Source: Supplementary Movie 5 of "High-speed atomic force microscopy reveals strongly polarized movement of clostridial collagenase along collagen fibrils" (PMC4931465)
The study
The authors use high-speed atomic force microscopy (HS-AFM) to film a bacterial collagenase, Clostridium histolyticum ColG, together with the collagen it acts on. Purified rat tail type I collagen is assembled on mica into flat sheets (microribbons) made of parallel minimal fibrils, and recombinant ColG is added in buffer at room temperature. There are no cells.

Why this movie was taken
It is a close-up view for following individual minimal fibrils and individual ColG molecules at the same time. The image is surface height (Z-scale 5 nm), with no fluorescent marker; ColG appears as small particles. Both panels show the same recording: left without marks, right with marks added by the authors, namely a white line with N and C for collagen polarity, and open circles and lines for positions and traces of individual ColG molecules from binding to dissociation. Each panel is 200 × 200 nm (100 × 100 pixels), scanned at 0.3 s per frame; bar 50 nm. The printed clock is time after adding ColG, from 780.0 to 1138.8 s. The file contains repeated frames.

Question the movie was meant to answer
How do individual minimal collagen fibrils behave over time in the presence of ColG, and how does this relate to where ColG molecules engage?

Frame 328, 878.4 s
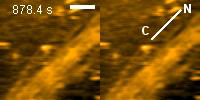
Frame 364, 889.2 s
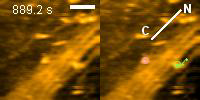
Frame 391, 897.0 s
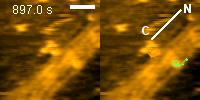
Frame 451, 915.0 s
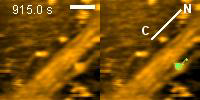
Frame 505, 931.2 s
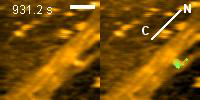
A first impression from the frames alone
A ColG slides along a parted fibril and stops at the fork, where it stays about 83 s. Seen: the ColG marked from 883.2 s shifts about 17 nm toward collagen's C-terminal side within 2.4 s. It stops where the loose strand meets the bundle, then drifts only a few nanometres until 967.2 s. Most other marked contacts last seconds. The step is opposite to the direction of the longest runs in this movie. Inference: a free minimal fibril may act as a track that ColG can diffuse along, and the point where neighbours pack against it may stop or trap the enzyme. This would be arrest set by local packing rather than by sequence alone. A tight binding site that happens to lie at the fork is an alternative.

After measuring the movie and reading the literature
One collagenase stayed 84 seconds at a split
One bacterial collagenase molecule stayed almost still for about 84 seconds at the split between a loose collagen strand and its bundle, but it did not slide to an existing fork: shortly before it arrived the split ran about 20 nm beyond where it settled, and the split also closed at another time with no enzyme marked there.

Against the finding first: the controls that would show a fork causes arrest (many events, zinc mutant, matched unforked sites) cannot be run here, and the checks that could be run went against a fork trap. This is one event, 1 of about 52 marked visits in the movie, with no match in the four other movies opened.

Seen: a particle appears at the far flank around 883 s and leaves at 967 s. The local signal switches on and off sharply and is present in every sampled frame from 885.6 to 966.6 s. The mark lasts 84 s; the next longest is about 24 s. It jitters by about 3 nm and creeps several nanometres toward N, opposite to its first step.

The slide is not established. In the unmarked panel a particle is already at the final place at 882.6 s, then lies about 18 nm N-ward for two samples, then returns. That is back-and-forth, or two molecules. The N-ward position lies nearer the gap than the strand's ridge.

The fork was not fixed there. At 850-878 s the split ran through the stopping place and about 20-28 nm beyond. It became shallower just before landing. With ColG bound, gap remained on its C side until about 915 s, and only later did particle and vertex coincide. The closure extends beyond the particle's footprint, which tempted me to call it a staple. But at 833-846 s the same split was closed or shallow with no ColG marked there, and after release it reopened only slowly. The split breathes by itself, so neither fork-traps-enzyme nor enzyme-closes-fork is shown.

Untested: why it stayed. The active-enzyme rate makes 84 s essentially impossible, but zinc-depleted ColG has rare dwells near 75 and 118 s in the supplement, although even that rate makes them unlikely. An inactive molecule, a tight site, or a misfolded collagen particle would each fit; zinc cannot be seen.

Other movies: in Movie 3 ColG pauses about 8-9 s between parted fibrils and the clear runner leaves toward N; in Movie 6 one moves N-ward at a gap's end; MMP-1 in Movie 7 ranges back and forth.

The source paper draws this trace in Fig. 5a and probably counts it in Fig. 5c without comment. If so, its roughly 550 nm of run length is mostly jitter: I sum 412 nm of steps for under 10 nm net drift. The ramp's 29 s offset from the movie clock is unexplained. Modest interest.

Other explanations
1. Fork traps a sliding ColG (first reader), about 0.1. For: late coincidence with the vertex; marked C-ward step; vertex may have been near at 879-883 s. Against: split passed the stop at 850-878 s; particle already at the final site before the marked slide; split present for most of 808-883 s and for 55 s after release with no other long visit at this site; 0 of 4 other movies.
2. ColG staples strand and bundle together, about 0.1. For: C-side closure beyond the particle's footprint while bound. Against: closing began about 875 s, before the mark; closure at 833-846 s without a marked ColG; C side did not promptly reopen on release.
3. Not ColG: misfolded collagen particle, about 0.1. For: such particles exist without enzyme and diffuse extremely little. Against: abrupt arrival and exit, ColG-like height.
4. Relay of several molecules, about 0.05. Against: signal in every sampled frame after 885 s.
A tight sequence or damaged site is a sub-case of the best explanation (about 0.25 of the total). Frozen frames and drift excluded.

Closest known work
PMC4931465 (source, opened) is nearest: same molecule drawn, probably counted; packing limits access; rearranging fibrils; rare long dwells of zinc-depleted ColG. What is left as new: only that this ColG stayed 84 s in the presence of active enzyme and where the split ended before, during and after.
PMC3164694 (opened, keyword passages): MMPs diffuse on collagen fibrils and an MMP-9 homodimer is immobile there; it also mentions AFM work in which MMP-9 accumulates at the end of a cleaved collagen fragment. Same: a collagen-binding protease can be immobile or gather at a structural end. Differs: other enzymes, no fork.
PMC3711286 and PMC10006499: search results only, not opened.
Nothing found on ColG at a fibril fork in 7 searches.

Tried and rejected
My own first reading, that the ColG stapled the split and the gap reopened on release: the enzyme-free check went against it, and it is now a rival at 0.1. Blind persistence scan of Movies 3, 4, 5 and 7: contaminated by fibril ridges. Authors' marks by colour: clock digits excluded by position. Automatic vertex confuses footprint and vertex while bound and gave a vertex N-ward of the stop at 842-845 s, in line with spontaneous closure. Movie 3 green track first looked like an N-to-C slide; its overlay shrinks with time and the molecule moves C to N. Strand displacement on arrival (about 12 to 6 nm) coincides with closure already under way, not claimed.

